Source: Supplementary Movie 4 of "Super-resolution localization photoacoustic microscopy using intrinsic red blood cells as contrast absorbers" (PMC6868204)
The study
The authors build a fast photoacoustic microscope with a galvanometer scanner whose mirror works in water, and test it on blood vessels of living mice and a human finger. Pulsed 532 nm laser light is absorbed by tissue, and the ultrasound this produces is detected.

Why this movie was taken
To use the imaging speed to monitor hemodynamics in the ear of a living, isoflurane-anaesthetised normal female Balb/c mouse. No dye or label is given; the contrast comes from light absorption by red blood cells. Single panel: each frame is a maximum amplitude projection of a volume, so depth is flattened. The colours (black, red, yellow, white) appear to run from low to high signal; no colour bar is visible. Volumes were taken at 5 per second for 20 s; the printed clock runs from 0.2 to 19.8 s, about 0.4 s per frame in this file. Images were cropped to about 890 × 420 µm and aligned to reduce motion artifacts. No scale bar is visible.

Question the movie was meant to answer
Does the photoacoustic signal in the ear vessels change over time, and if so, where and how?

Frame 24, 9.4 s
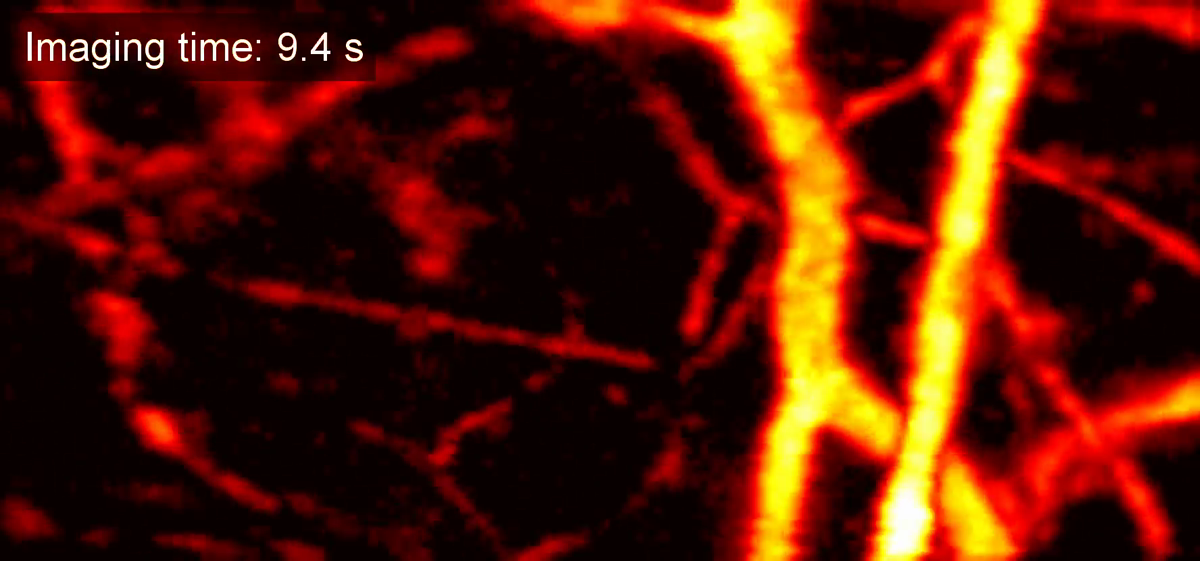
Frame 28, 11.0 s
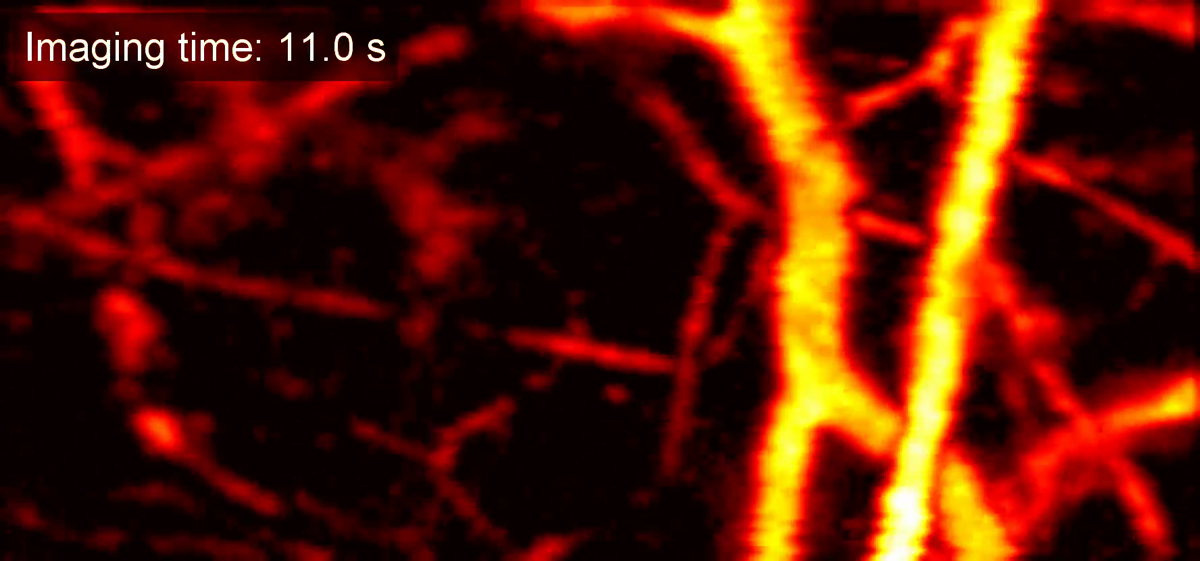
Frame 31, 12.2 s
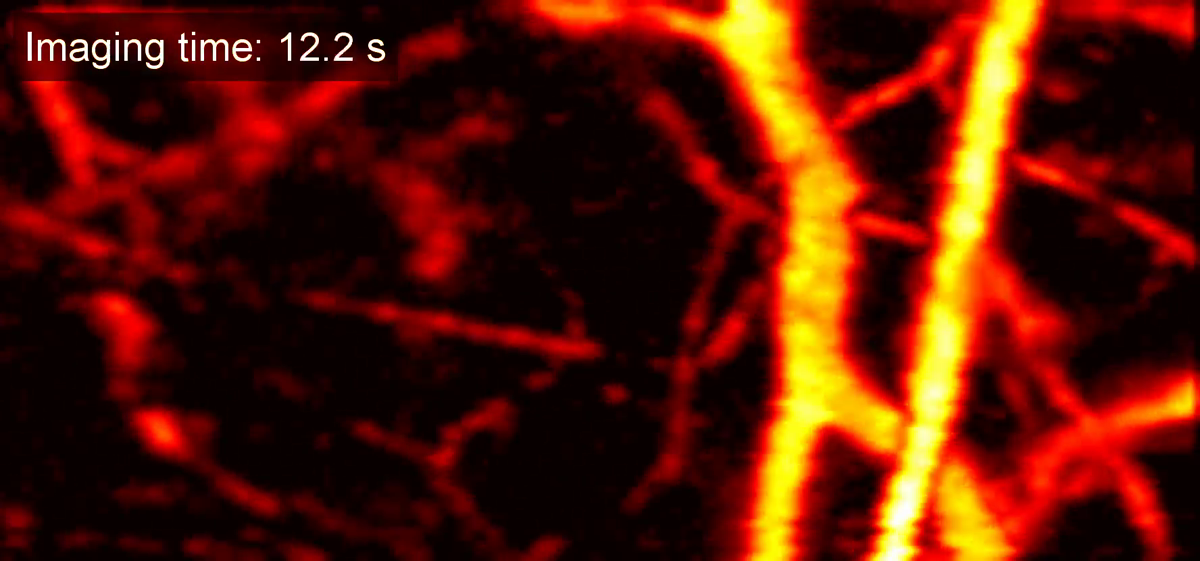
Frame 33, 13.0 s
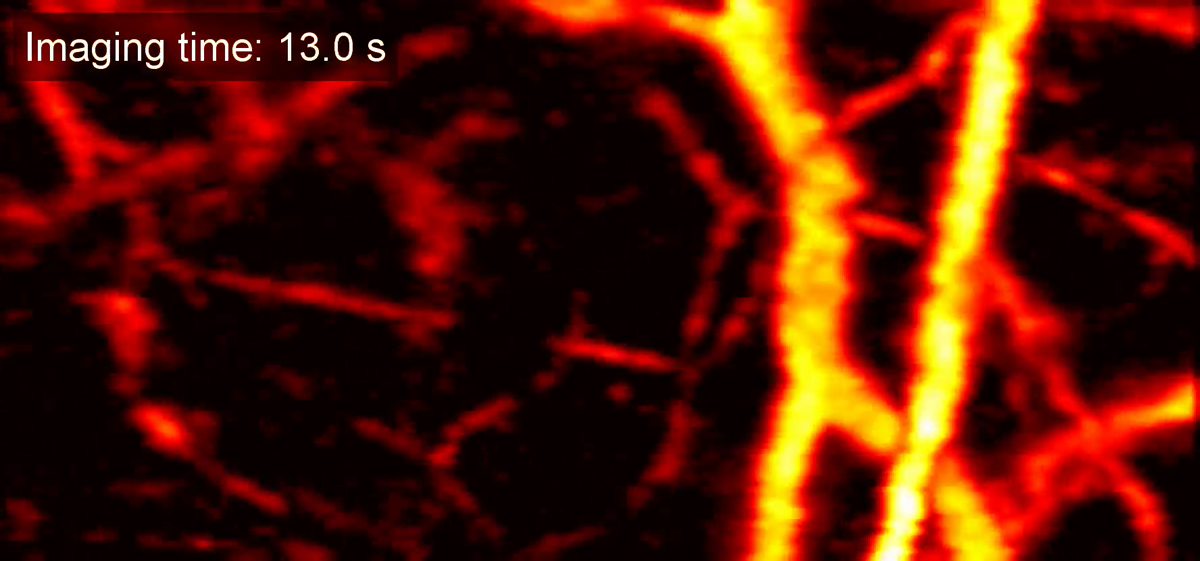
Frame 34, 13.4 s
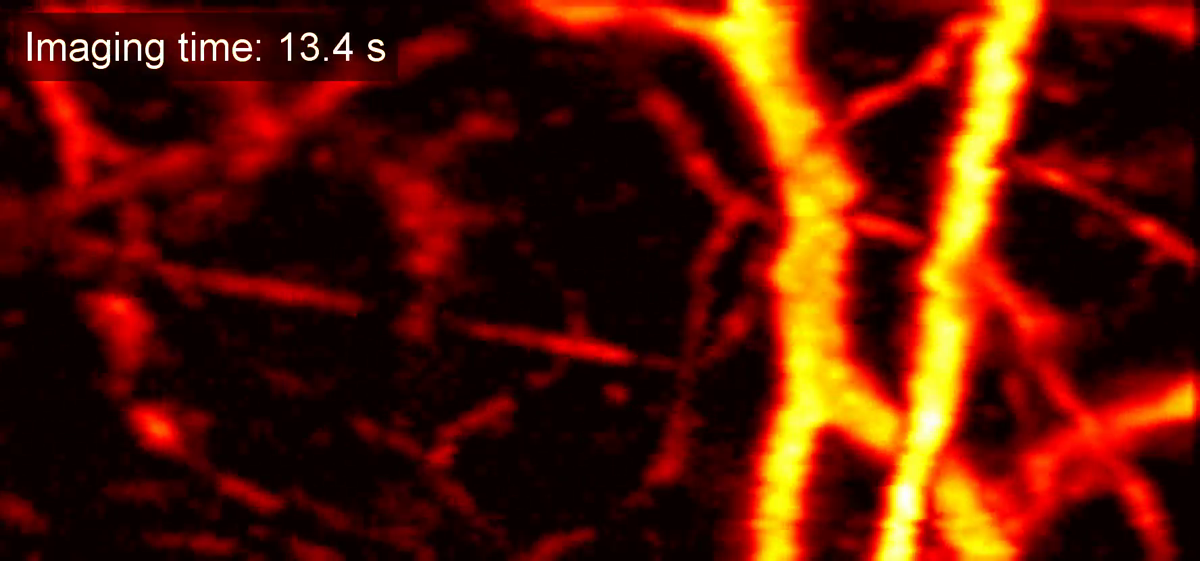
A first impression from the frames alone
Red-cell supply seems to alternate between the two outlets of one capillary junction. Seen: at 9.4 s both the long capillary's entrance and the lower descending capillary are poor in red cells. At 11.0-11.8 s the descending capillary is well filled while a gap passes through the feeding arm and cuts off the long capillary's column. At 12.6-13.0 s the long capillary refills while the descending one breaks up near the crossing. Established: red cells divide unequally at capillary branches, and models of red-cell traffic predict that such networks can oscillate without any change in vessel diameter. Inference: part of the pulsing may arise at this junction, from cells switching between outlets, rather than from upstream tone. Gaps shared by both outlets at 9.4 and 19.8 s point to an upstream contribution too. Few switches are visible and the signal is weak.

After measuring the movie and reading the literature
Two capillary streams cross; switching not shown
What looked like red cells being switched between two branches of one ear capillary junction is, in the frames named, better explained by two separately fed streams that meet in the flattened image, each carrying its own dense and sparse stretches at its own speed.

The first reader saw the frames well but read two streams as one junction. Near the forking trunk four thin limbs meet in the flattened image: a short arm from the trunk (F), the long capillary (L), and an upper (U) and lower (D) descending capillary. Signal comes from red cells, so dark stretches are taken as cell-poor blood (inference).

Two limits come first. Depth is lost, so a physical connection cannot be tested. And the search for switching would miss a weak effect: alternation injected at 0.5 SD gave a median r of only -0.19.

The named events exist. At frame 24 the entrance of L and the top of D are sparse. At 27-29 a gap runs down F, and at 30-31 it cuts L while D is full. D thins from frame 33.

Plotting signal along each path shows where three of the four main changes came from. The dense stretch that refills D at 28-32 was in U at frame 18 and is followed through the crossing to frame 38. The sparse stretch reaching D at 24 was in U from 15-16. The L gap at 30-31 was in F at 27-29. The L gap at 24 has no clear parent, only a shallow dip in F at frame 23.

U forecasts D with r = 0.86 at one speed, against a control maximum of 0.65. F forecasts D at 0.37, no better than its controls. F forecasts L at 0.80 (control maximum 0.59). The streams differ in speed, about 75-95 and 30-45 um/s. The two outlets show r = -0.07, and no negative relation once each supply is removed.

Several results go the other way. Over the whole movie only 3 of 5 L gaps and 3 of 8 scorable D gaps have a clear low parent; most of D's brief early gaps do not, and U to D is only 0.36 in frames 13-24. Those early gaps are undersampled, and D and L are not opposed there (r = +0.12). L gaps tend to meet a fuller D (p = 0.06, seven frames), and r is -0.64 in the last 14 frames. So my claim covers the slow changes in the named window, not every gap.

The source paper's Fig. 4b plots travelling gaps in this long capillary but not the crossing. Alternating partition with negatively correlated outflow velocities is described for mouse cortex, and oscillations are modelled; this movie adds no evidence for either. Three other movies show a different field without flow.

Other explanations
1) One junction with cells switching between outlets (the finding): 8%. For: frame-24 L gap seems to start at the crossing; weak tendency for L gaps to meet a fuller D (p = 0.06; r = -0.64 in frames 37-50); several D gaps lack an upstream parent. Against: no anti-correlation overall or after supply is removed; r D-L is +0.12 in frames 1-20, where the unparented D gaps lie; F does not forecast D.
2) A real junction with each inlet going mostly to its own outlet and slight exchange: about 30% as anatomy; compatible with the best explanation. For: four limbs meet within resolution, and unparented gaps remain. Against: content and speed largely persist in each stream. Needs depth data.
3) Shared upstream supply modulating both streams: 5%. F-U zero-lag r 0.27 (null 95% 0.22) but 0.19 high-passed, within null. Slow decline may be shared.
4) Motion, focus, display gain or noise: 5% for the travelling fronts, but a likely contributor (about 40%) to D's brief gaps in frames 1-20, which recur at about 0.35 cycles per frame and are undersampled. Against for fronts: they travel; background, isolated dot and another capillary do not follow D or L (|r| 0.25 or less), though trunk and L share r = 0.44.

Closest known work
PMC6868204 (opened): nearest for the data; same movie and same travelling gaps in the long capillary with speed; differs in not treating the crossing. PMC6750893 (passages opened): nearest for the idea; mouse cortical capillary bifurcations in vivo and simulated, stating that alternating distribution of red cells at a divergent bifurcation gives negatively correlated outflow velocities; here tissue differs, signal not velocity is measured, and no such negative relation is found. PMC9270315 (passages opened): model of self-sustained oscillation in a three-node network with a redundant vessel, citing earlier oscillations in vivo and in vitro; no junction or cycle is shown here. PMC5114676, PMC7571285, PMC11480766: search abstracts only, in vitro partition and lingering. Left as new: only that the descending capillary is a second, slower stream, a detail of one field.

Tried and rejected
Outlet correlations with roll and phase-randomised nulls: no anti-correlation of outlets. F_lo to D_up at lag -1 (r = -0.33) passed the roll null but has D leading its supposed feeder, among many tests. A filtered F_lo-D_lo (-0.23 at lag 1) and L2-D_lo (-0.29 at lag -2) also passed the roll null; small, not seen unfiltered, not corrected for about 36 tests. Gap co-occurrence (p = 0.06) and late-window r = -0.64: suggestive, post hoc. A check's fixed-speed control (max 0.48-0.49) was too lenient and its F-to-D values (0.16 or less) covered only four speeds; both replaced by the speed-maximised test in a check. U and crossing opposed at zero lag in frames 1-20 (-0.43): undersampled, not interpreted. A check failed on syntax and was rerun as a check.

